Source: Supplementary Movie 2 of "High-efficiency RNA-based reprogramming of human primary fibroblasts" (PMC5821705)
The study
The authors transfect human primary fibroblasts with synthetic modified mRNAs encoding reprogramming factors plus miRNA-367/302 mimics, derive induced pluripotent stem cell (iPSC) lines, and test what those lines can differentiate into.

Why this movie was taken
It is part of the in vitro test of mesodermal differentiation. Cells of iPSC line IN2-2, derived from neonatal fibroblast line FN2, were put in suspension culture to form embryoid bodies (cell aggregates) and treated with a cardiomyocyte-directed series of factors (BMP4, activin A, bFGF, then VEGF and DKK1) over about two weeks. The exact day of filming is not stated for this clip. Single panel, transmitted-light bright field on a spinning disk microscope; no fluorescent marker, so grey level only reflects how much light passes through. The printed clock runs from 0 to 11.482 s. Scale bar 100 µm.

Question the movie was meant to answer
Do the aggregates stay still or change in shape or position during the clip, and if they change, where and with what timing?

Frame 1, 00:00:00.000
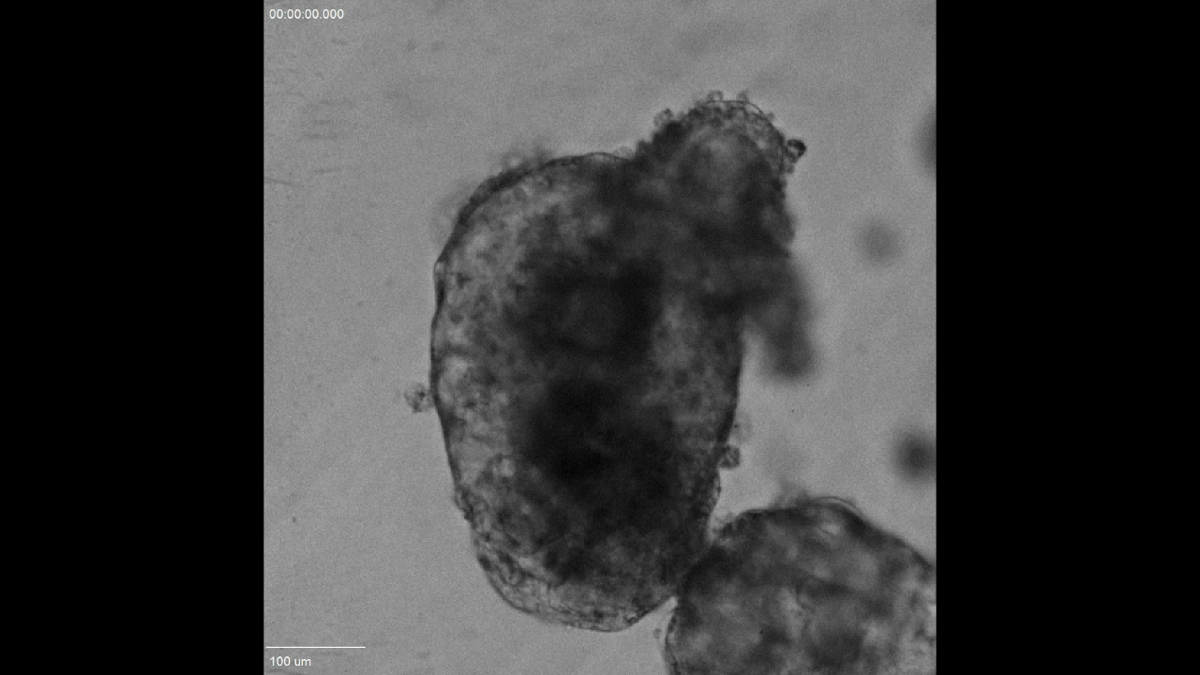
These embryoid bodies are iPSC aggregates in which cells, no longer held pluripotent, sort into several lineages. BMP4, activin A and bFGF normally push cells toward mesoderm; VEGF and the Wnt inhibitor DKK1 then favour cardiac progenitors. If cardiomyocytes mature far enough, pacemaker-like cells depolarise spontaneously, gap junctions spread the action potential, and calcium entering and released from internal stores drives actin-myosin shortening. Contraction would then tug passive neighbours and recoil within a second or so, which is why a clip of about 11 s is enough to test for it; growth or migration would be far too slow to see.

The main body, roughly 300 by 470 µm, is a cohesive tissue rather than a loose clump: a smooth, thin surface layer, probably epithelial, bounds it, while the paler rim suggests looser or fluid-filled tissue around a thick, light-blocking core. A rougher lobe joins one end, with an out-of-focus arm beside it, and a second aggregate touches the opposite end. Rounded cells clinging to the surface are probably being shed or dying. Cell identity cannot be read without a marker, and one frame cannot tell rest from contraction, so this outline serves only as the reference shape.

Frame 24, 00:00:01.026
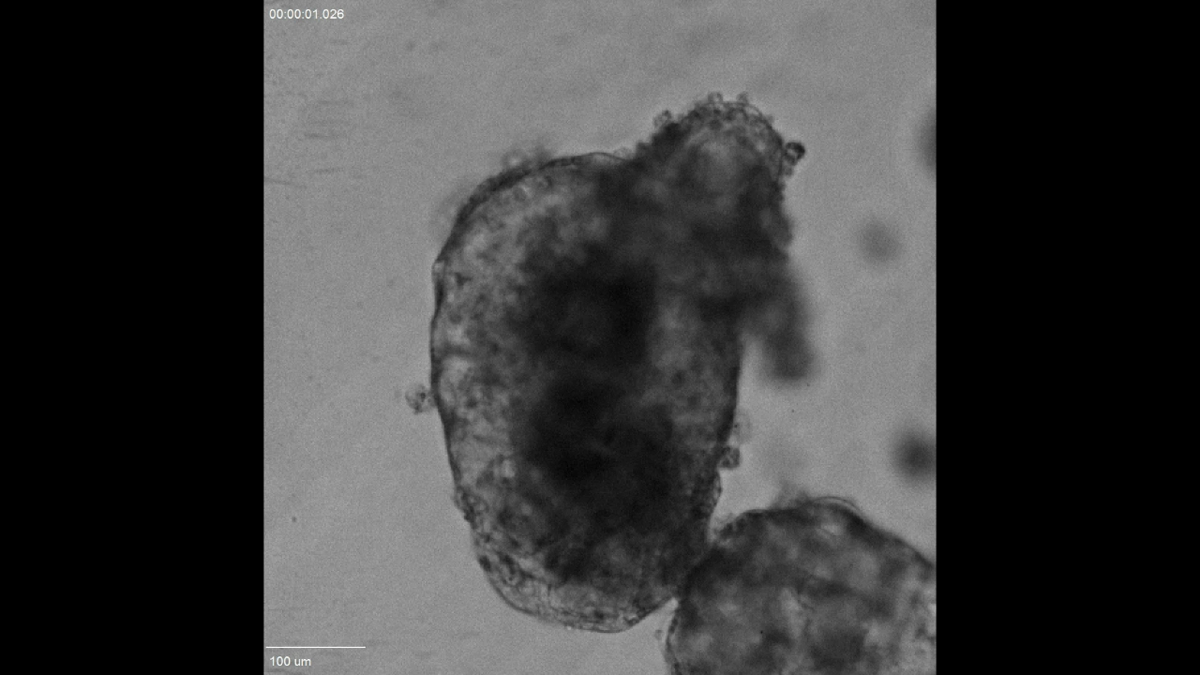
The embryoid body has made a fast, local movement that looks like the start of a contraction. The tissue holds its reference shape for about 0.7 s; then, within the next third of a second, the lobe and the adjoining upper core shift together. The core's edge facing the arm retracts by roughly 5 to 6 µm, and the rounded cell on the lobe's flank is carried about 2.5 µm toward the main body. The rest responds more weakly: the opposite wall bulges outward by about 1 µm, and the far end presses outward and pushes the touching aggregate by about as much. The free-floating clumps stay put, which argues against stage drift or flow.

Rest followed by an abrupt pull fits electrically coupled cardiomyocytes shortening on a calcium rise. The tissue moves toward the upper core from several sides, so the force probably arises in or near it, with attached cells, walls and neighbour displaced passively. The source cannot be located exactly in such thick tissue. No recoil is visible yet, so relaxation and repetition are still needed to call this a beat.

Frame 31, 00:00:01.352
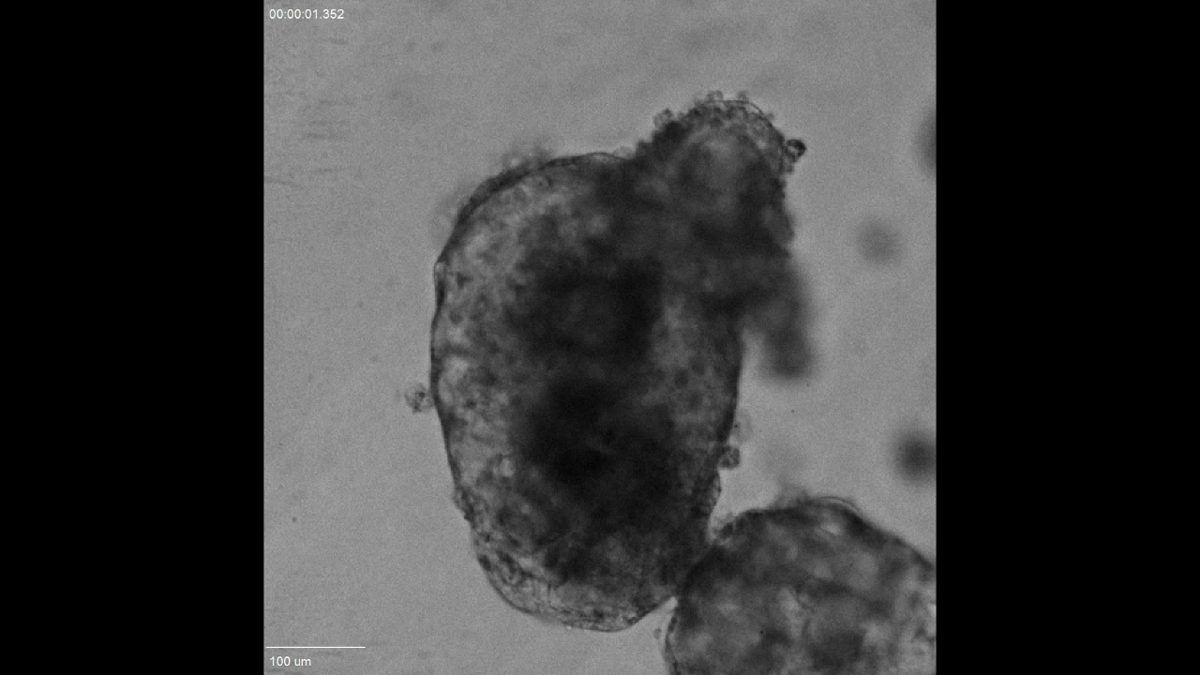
The embryoid body now relaxes, supplying the recoil missing from the first pull. Within about 0.33 s the upper core's edge slides back toward the arm by roughly 5 to 6 µm, nearly the whole distance it had retracted. The lobe lifts away from the main body again, carrying its rounded cell about 2.5 µm outward. The opposite wall, far end and touching aggregate also return from their displacements of about 1 µm, while the arm is last and still lies about 1 µm toward the main body.

Shortening and recoil together take well under a second, as expected of a cardiomyocyte twitch and too fast for cell crawling or non-muscle actomyosin. In cardiomyocytes, SERCA pumps calcium back into the sarcoplasmic reticulum and the sodium-calcium exchanger expels some, so myosin releases actin. The stretched or compressed neighbouring tissue then probably springs the region back, the dangling arm lagging as a passive load would. This makes one complete contraction-relaxation cycle; rhythm still needs a repeat, and cardiac identity a marker.

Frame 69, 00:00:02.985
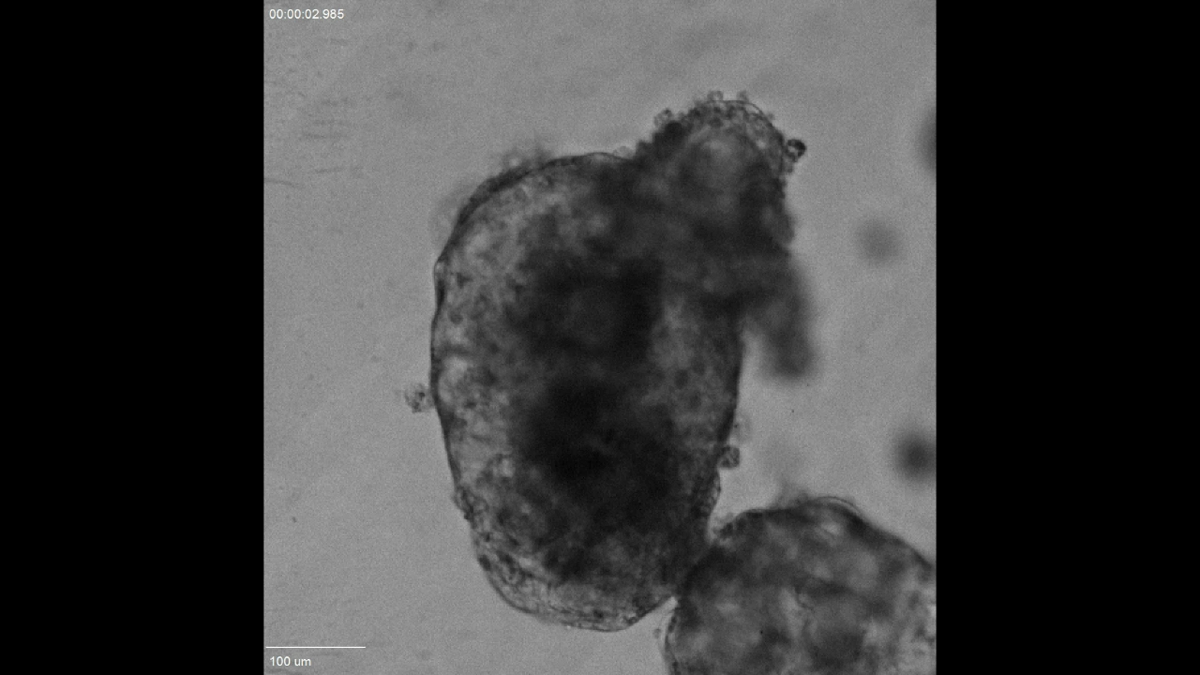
The embryoid body is at rest. For about 1.6 s after the recoil, the upper core's edge and the lobe with its rounded cell hold their relaxed positions to within a few tenths of a micrometre. Only the arm still creeps outward, by about 1 µm over the first 0.65 s, before it too is still. The tissue ends without lasting deformation, so the first movement looks like a reversible, elastic twitch with a short viscous tail in the arm, rather than a slow rearrangement or a drift of the aggregate.

If cardiomyocytes are the source, this is the equivalent of diastole: cytosolic calcium is low and myosin is largely disengaged. Pacemaker-like cells would probably be depolarising slowly toward threshold through the funny current and spontaneous calcium release, none of which bright field can show. With no second pull seen in the roughly 2 s since the first, any regular rhythm would be slower than about 30 per minute, at the slow end for stem-cell-derived cardiomyocytes. An irregular or isolated twitch remains possible until another occurs.

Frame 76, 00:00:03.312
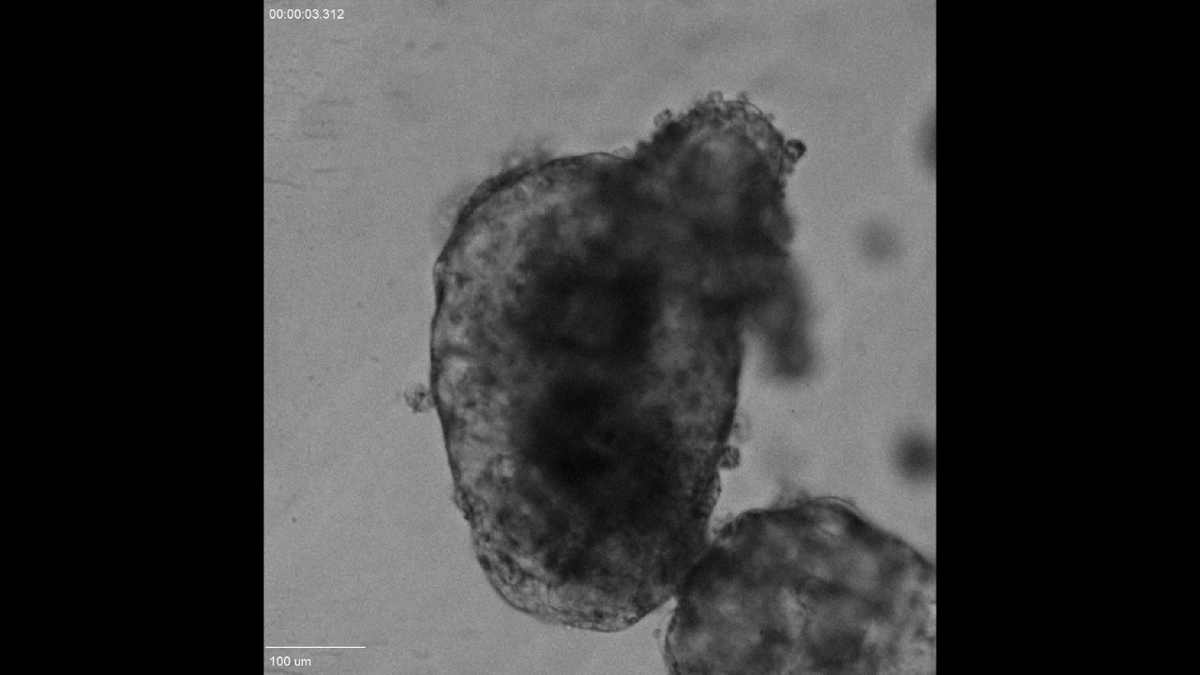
The embryoid body begins a second contraction. Within about 0.33 s of rest, the upper core's edge facing the arm retracts by only about 1 µm, and the lobe's rounded cell is carried about 0.5 µm toward the main body. The core's corner and the lobe's surface soften as much as in the first pull despite this small shift, so the tissue was probably moving fast during the exposure. The opposite wall bulges outward by about 0.3 µm, while the arm and touching aggregate have barely responded. The same region is pulling in the same direction as before.

The repeat makes a chance tug unlikely and favours an intrinsic trigger, probably pacemaker-like cells reaching threshold and recruiting coupled cardiomyocytes through calcium-induced calcium release. The first pull was caught strongly shortened and this one near its start, so the spacing is probably 2.3 to 2.6 s, or about 23 to 26 per minute if the rhythm is regular. That is slow, though slow spontaneous beating is known in other stem-cell-derived cardiomyocyte cultures. One interval cannot establish regularity, and full shortening and recoil have yet to be seen.

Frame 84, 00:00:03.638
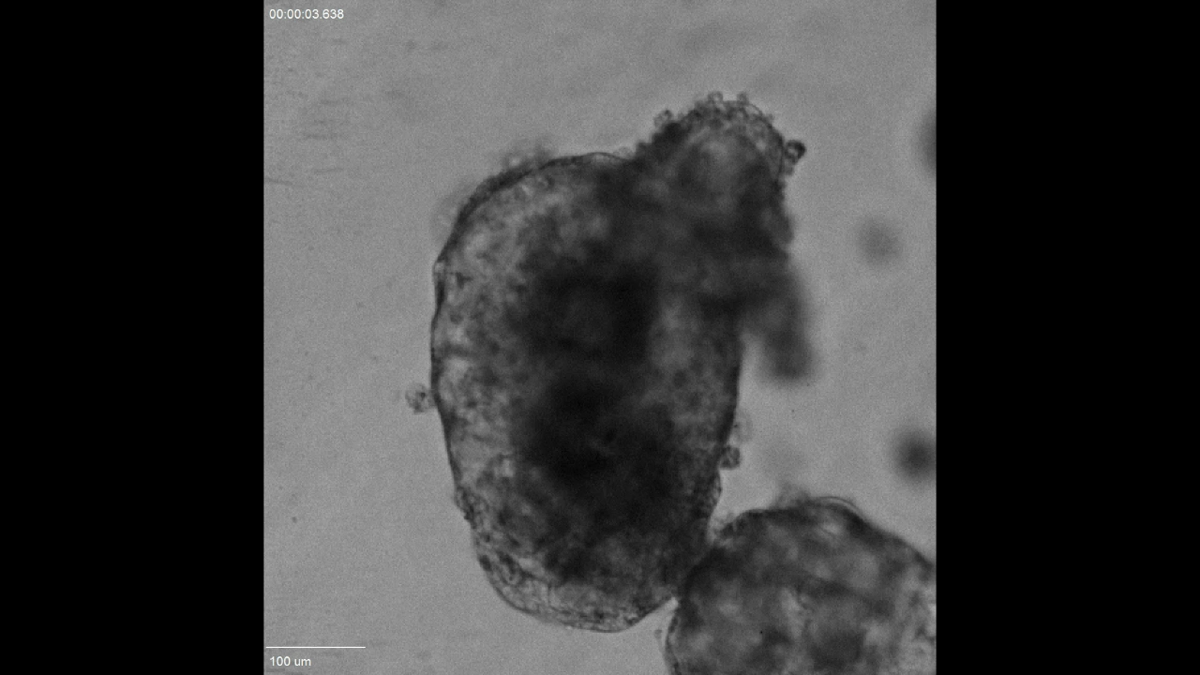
The second contraction is still under way, but the embryoid body is probably past its peak. The upper core's edge now lies about 3 to 4 µm from rest, some 2.5 µm further in than 0.33 s earlier, and the lobe's rounded cell has been carried about 1 µm further. The arm shifts about 2 µm toward the main body and away from the lobe, and the touching aggregate is pushed by about 0.8 µm, nearly as far as in the first pull. The core and the opposite wall are displaced less than they were then.

That mixture suggests that the peak fell between these two frames, with the core already relaxing while the arm and touching aggregate, probably dragged and pushed passively, lag behind. The first twitch was caught strongly shortened in one frame and had recoiled by the next, so 0.33 s sampling can catch the same kind of twitch at different phases. In cardiomyocytes, this stage would span the end of the action-potential plateau, as L-type calcium current ends and SERCA begins to clear calcium. Complete recoil still has to be seen.

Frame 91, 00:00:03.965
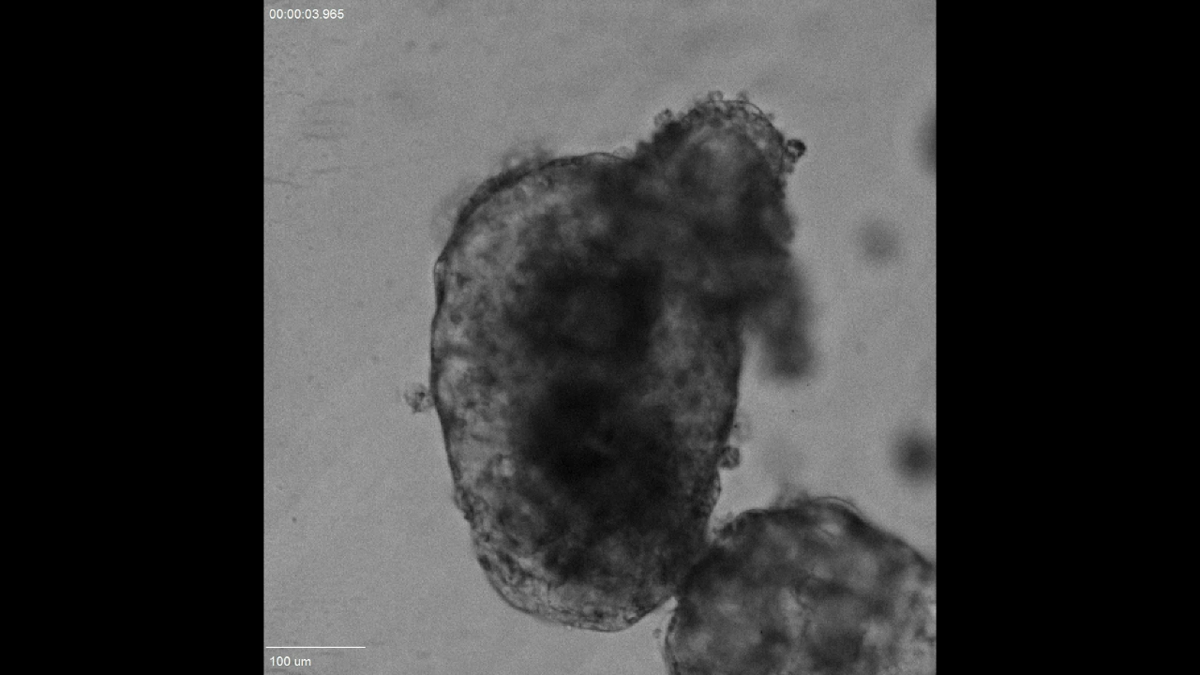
The embryoid body now releases its second contraction, completing a second contraction-relaxation cycle. Within about 0.33 s, the upper core's edge slides back toward the arm by roughly 3 to 4 µm and regains its sharp corner. The lobe's rounded cell moves about 1.5 µm away from the main body, and the arm and the notch beneath it shift back toward the lobe by about 1.5 µm. The far end and touching aggregate also return by somewhat under 1 µm.

The arm's return together with the core and lobe favours passive dragging over a separate contracting cluster. Two frames caught this pull and only one caught the first, but a shortened phase of about 0.33 to 0.65 s fits both, so the beats need not differ. In cardiomyocytes, this release follows repolarisation, as L-type channels close and SERCA and sodium-calcium exchange lower cytosolic calcium. The reversible repeat strengthens the case for spontaneous beating; regularity needs a third onset.

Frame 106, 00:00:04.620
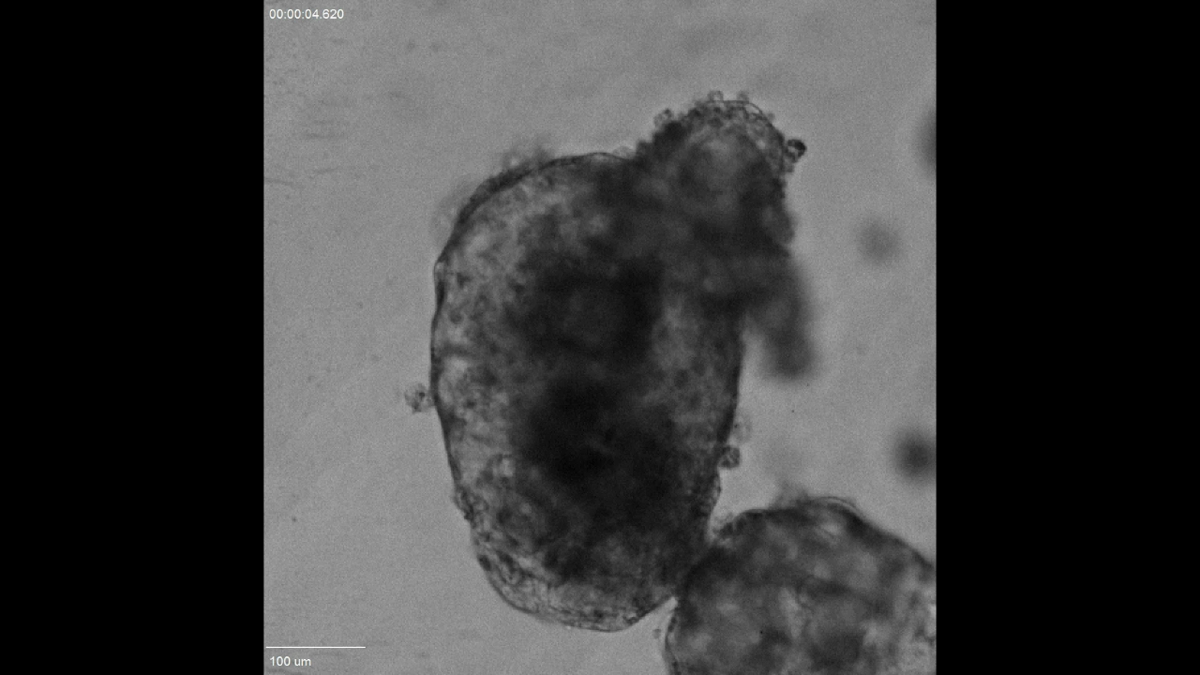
The embryoid body is at rest again after its second contraction. For about 0.65 s, the upper core's edge and the lobe with its rounded cell hold the positions they recoiled to. The arm alone eases outward by another 0.5 µm or so, as it did after the first pull. The release at 3.965 s was therefore essentially complete in the contracting region, with only a faint tail in the arm and no extra twitch behind it.

Returning to the same resting shape after both pulls suggests that elastic neighbouring tissue resets the region each time. If cardiomyocytes are the source, calcium is probably low again and pacemaker-like cells are drifting back toward threshold, though bright field shows neither. This pause is still too short to test the rhythm, because the first rest lasted well over 1.6 s. A regular rhythm with the earlier spacing of 2.3 to 2.6 s would put the third pull near 5.3 to 5.9 s; a clear miss would point to irregular firing.

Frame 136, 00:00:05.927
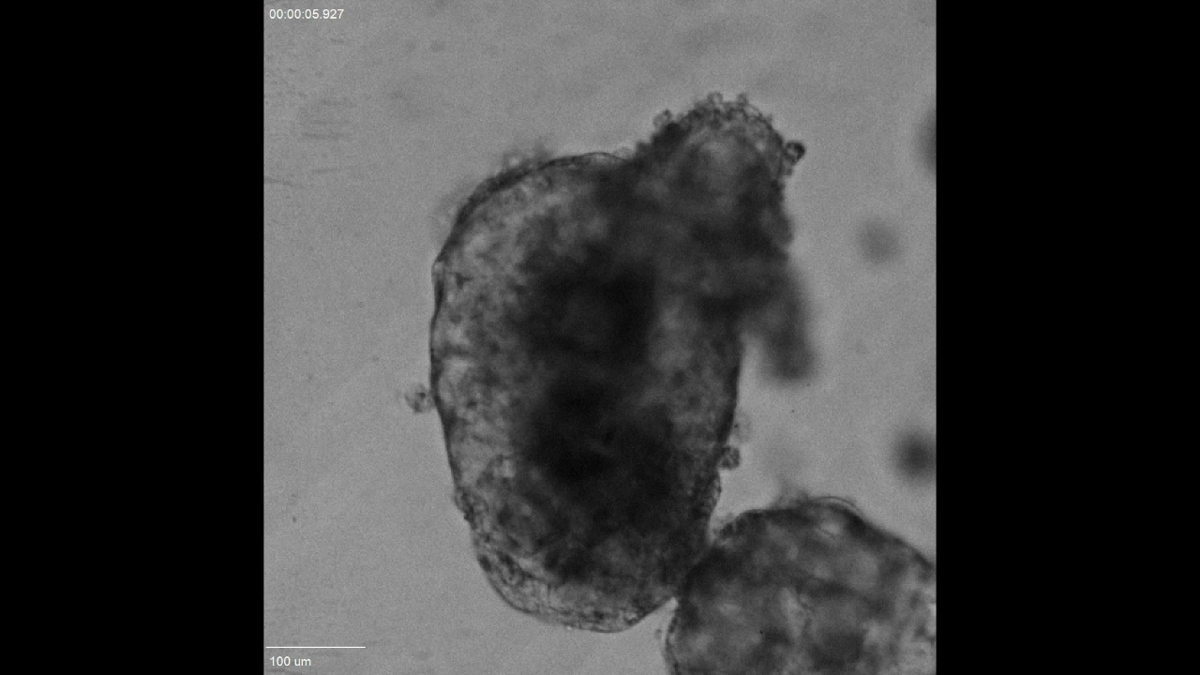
The embryoid body contracts a third time, after a quiet rest. The upper core, lobe and arm hold their relaxed positions until about 5.60 s; by 5.927 s the core's edge facing the arm has retracted by roughly 5 to 6 µm and its corner has softened and dropped toward the far end. The lobe's rounded cell is carried about 2 µm toward the main body. The opposite wall bulges outward by about 1 µm, and the far end and touching aggregate are pushed by just under 1 µm, much as in the first pull.

The pull falls in the window predicted from the earlier spacing. Within the 0.33 s sampling, the three onsets fit one period of about 2.3 to 2.6 s, or 23 to 26 per minute, so irregular firing now looks less likely. The same site and direction, and an amplitude close to the first pull's, suggest one dominant pacemaker focus, probably recruiting the same coupled cardiomyocytes each time. Calcium and voltage remain unseen, and this pull's recoil is still to come.

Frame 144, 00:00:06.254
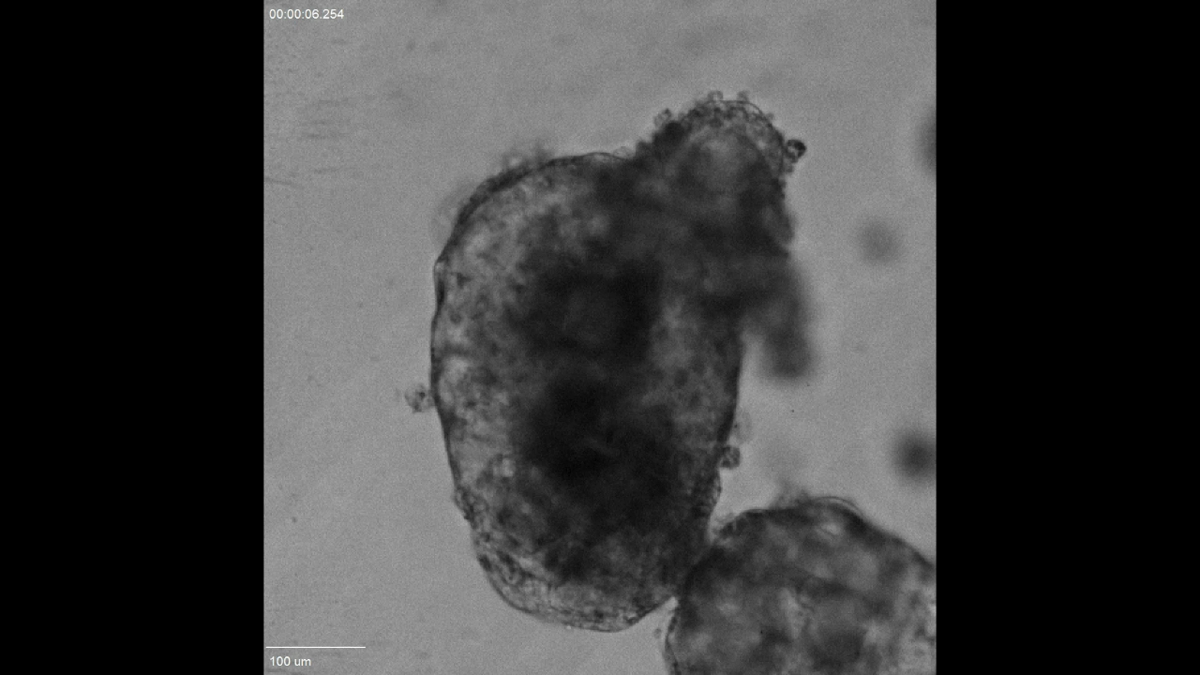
The embryoid body releases its third contraction. Within 0.33 s, the upper core's edge slides back toward the arm by roughly 4 to 5 µm, most of the distance it had retracted, leaving about 1 µm to go, and its corner lifts and sharpens. The lobe's rounded cell moves about 1.7 µm away from the main body. The arm's tip swings slightly further toward the main body even as it rises toward the lobe, so it lags behind the core as a passive load would. The opposite wall has already returned, while the touching aggregate is about halfway back.

This pull fits the same 0.33 to 0.65 s shortened phase, so the tissue spends most of each roughly 2.4 s cycle relaxed. The slow rate therefore seems set by the wait between triggers, probably slow pacemaker depolarisation, rather than by sluggish relaxation. If cardiomyocytes are the source, the quick return suggests effective calcium removal and crossbridge detachment, helped by elastic neighbours. A steady rhythm predicts the next pull near 7.9 to 8.5 s.

